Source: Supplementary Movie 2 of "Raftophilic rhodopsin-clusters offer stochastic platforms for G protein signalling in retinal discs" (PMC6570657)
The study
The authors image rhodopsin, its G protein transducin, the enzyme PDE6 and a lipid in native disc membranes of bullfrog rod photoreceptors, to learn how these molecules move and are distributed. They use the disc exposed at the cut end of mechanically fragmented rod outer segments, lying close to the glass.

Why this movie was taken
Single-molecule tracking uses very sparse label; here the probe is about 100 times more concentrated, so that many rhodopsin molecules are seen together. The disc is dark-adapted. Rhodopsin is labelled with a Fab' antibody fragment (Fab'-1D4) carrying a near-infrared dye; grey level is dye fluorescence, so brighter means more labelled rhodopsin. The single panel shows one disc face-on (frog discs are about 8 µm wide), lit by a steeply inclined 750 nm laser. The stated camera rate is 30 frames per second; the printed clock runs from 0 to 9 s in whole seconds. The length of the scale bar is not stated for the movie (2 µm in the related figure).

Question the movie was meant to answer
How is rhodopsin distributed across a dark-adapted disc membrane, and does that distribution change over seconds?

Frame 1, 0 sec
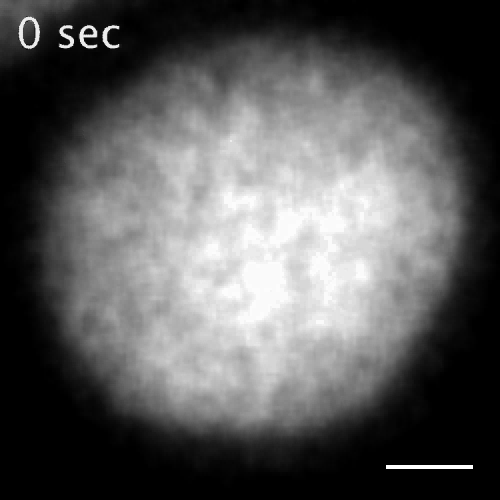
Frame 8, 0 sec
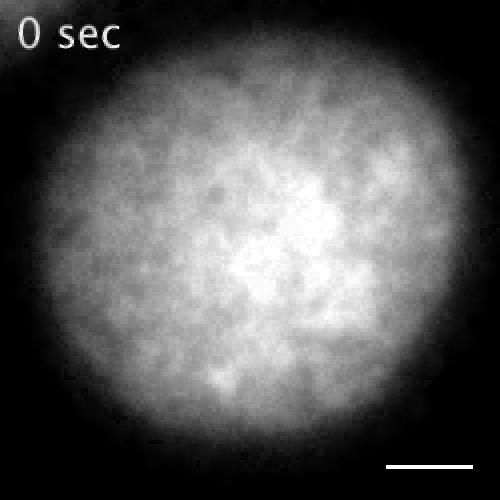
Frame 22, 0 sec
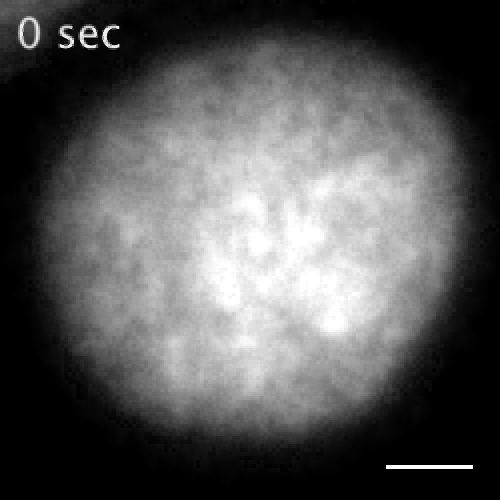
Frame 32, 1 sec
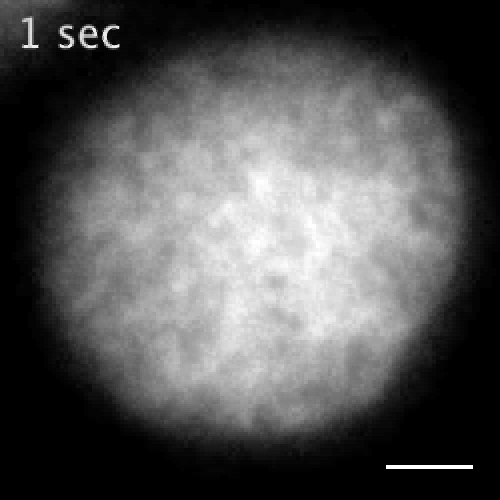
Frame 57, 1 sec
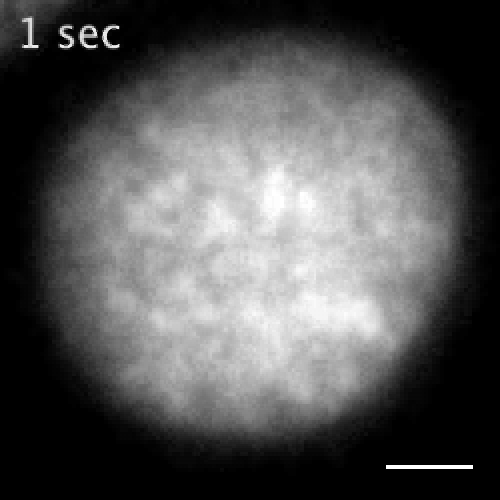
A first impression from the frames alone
Rhodopsin in the dark forms irregular patches that keep forming and dissolving without evening out. Seen: no two sampled frames share the same fine pattern. Patches of about 0.5 to 2 µm (if the bar is 2 µm) appear, merge, split and vanish in tenths of a second, and contrast is still present at 9 s. Known: freely diffusing receptors lose micrometre-scale excesses in about 0.1 to 0.2 s, and chance crowding of sparse label gives mottling. Inference: the membrane is in a dynamic steady state. It could be a fluctuating set of weakly associated, lipid-linked rhodopsin clusters that transducin meets at random, or number fluctuation of labelled receptors. Patch lifetimes do not separate these, but patch amplitude against label density could.

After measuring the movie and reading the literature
Flickering rhodopsin mottle: published, and chance could explain it
The ever-changing bright patches of rhodopsin in this one disc are real and already published as transient clusters, but chance crowding of independently drifting labelled molecules could produce much the same flicker, and the movie cannot tell the two apart.

First, what could not be done: no label series, fixed disc, uniform dye or second dense rhodopsin disc is available, so the cause of the mottle is untested. What follows concerns one disc.

Rod discs are crowded with rhodopsin. Do the flickering patches show receptors gathering into short-lived groups, or labelled receptors wandering past one another?

Seen: the mottle renews itself continuously while its contrast stays near 6% for nine seconds. It is correlated over about half a second, and the correlation disappears in 3 of 3 frame shuffles. The grain is near, but somewhat wider than, one optical spot, so larger patches may be chance chains of grains.

The paper already reports this. It calls the patches transient clusters that repeatedly form and vanish, with a kymograph, a lifetime of 0.13 s and a diffusion coefficient of 0.19 µm²/s. The finding is not new.

What I did not find there is a chance model for the dense images. Patterns of 0.9 to 1.8 µm relax by diffusion at about 0.33-0.42 µm²/s, within the range quoted for rhodopsin (0.1-0.6). Fluctuation variance is proportional to brightness in 10 of 11 bins, as for independent emitters, and there is little skew. Tracking peaks in 3 of 3 simulations of independent molecules gives lifetimes of about 0.11 s and an apparent D near 0.16, close to the published cluster values. Simulated clusters give similar numbers, so peak tracking cannot decide.

Several results go against me. The simulation with the right decay has 3.6 times too much contrast; those with nearly the right contrast decay too fast and are too fine-grained. The paper's three-state diffusion with the measured spot width also decays too fast. Patterns of 3-4 µm relax faster than one coefficient allows. In the transducin movie variance rises faster than brightness, so the proportionality holds in 1 of 2 dense movies. Simulated noise was not fully matched. Small or dissolving clusters remain possible.

A lipid said to avoid rafts also flickers, in the rim, while PDE6 keeps most of its pattern.

Conclusion: a dynamic steady state is supported. Chance crowding is the simpler and, I judge, likelier account (65%) for this disc; lipid-linked clusters are not excluded. The reader's view that lifetimes cannot separate them is supported for tracked peaks. The paper's single-molecule evidence is separate and not tested here.

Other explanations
1. Cluster rafts, as the paper concludes (about 25%). For: three-state single-molecule fits, central bias, IgG and cholesterol effects; decay slightly slower and grain wider than amplitude-matched free simulations; rising covariance/mean in Movie 5. Against, in this disc: no rise in unit brightness at the centre and little skew. Small clusters of constant size would also give variance proportional to mean, and clusters that dissolve in about 0.1 s were not simulated, so this is not excluded.
2. Camera or codec noise alone: rejected by correlation over about 15 frames that vanishes on shuffling.
3. Fixed inhomogeneity (incisures, illumination): a static pattern exists (CV 0.057) but cannot make the changing part.
4. Large or slow permanent clusters: all molecules in 10-label clusters at D 0.14 decay too slowly (0.92, 0.78, 0.67 at lags 2, 4, 6); skew 0.26 there is only weakly different from the movie. Disfavoured.
5. Focus or illumination flicker, or fast Fab' unbinding, as main cause (about 10% with unknown others): might add the fast decay at 3-4 µm; not tested.

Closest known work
PMC6570657 (opened) is the nearest: the source; same movie, same observation, interpreted as cluster rafts. What is left as new is only the chance-crowding comparison, which I did not find there. PMC2736152 (opened, passages): bulk rhodopsin diffusion in amphibian rods, accepted value 0.5 µm²/s, authors' own apparent values lower, with a variable immobile fraction perhaps from oligomers; no imaging of mottle. PMC4619631 (opened, passages): AFM of Xenopus discs, nanodomains of median 1,042 nm², far below the optical grain here. PMC7006936 (opened, passages): simulation by overlapping authors of raft-assisted rows of dimers. PMC3288038, PMC5783713, PMC4643199 (search abstracts only): general methods for separating real clustering or oligomers from apparent or chance ones; not about this mottle.

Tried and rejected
Noise only: rejected by shuffling. Absolute molecule counting: Movie 1 spots (16.7 per frame, threshold-dependent) scaled by label give about 2,200 molecules, whose simulated contrast is 3.6 times that seen; so amplitude neither supports nor refutes clusters. The label scaling and camera settings are assumptions. Fig. 3b bumps (0.1-0.2 units by eye) against single molecules (about 0.3): suggestive only. Lifetime or D of tracked peaks as a test: rejected, since simulated free molecules (0.105-0.114 s, D 0.15-0.17) and clusters (0.10-0.13 s, D 0.09-0.16) overlap; the real movie gave 0.084 s and 0.13. Paper's three-state diffusion with sigma 0.19: decays too fast. A first tracker threshold was too strict and a run stopped with an error; redone with sigma 0.25. Movie 5's rising covariance/mean speaks against generalising; 13% of central pixel values are saturated, and although often-saturated pixels were left out, I cannot say whether the rise is biological.

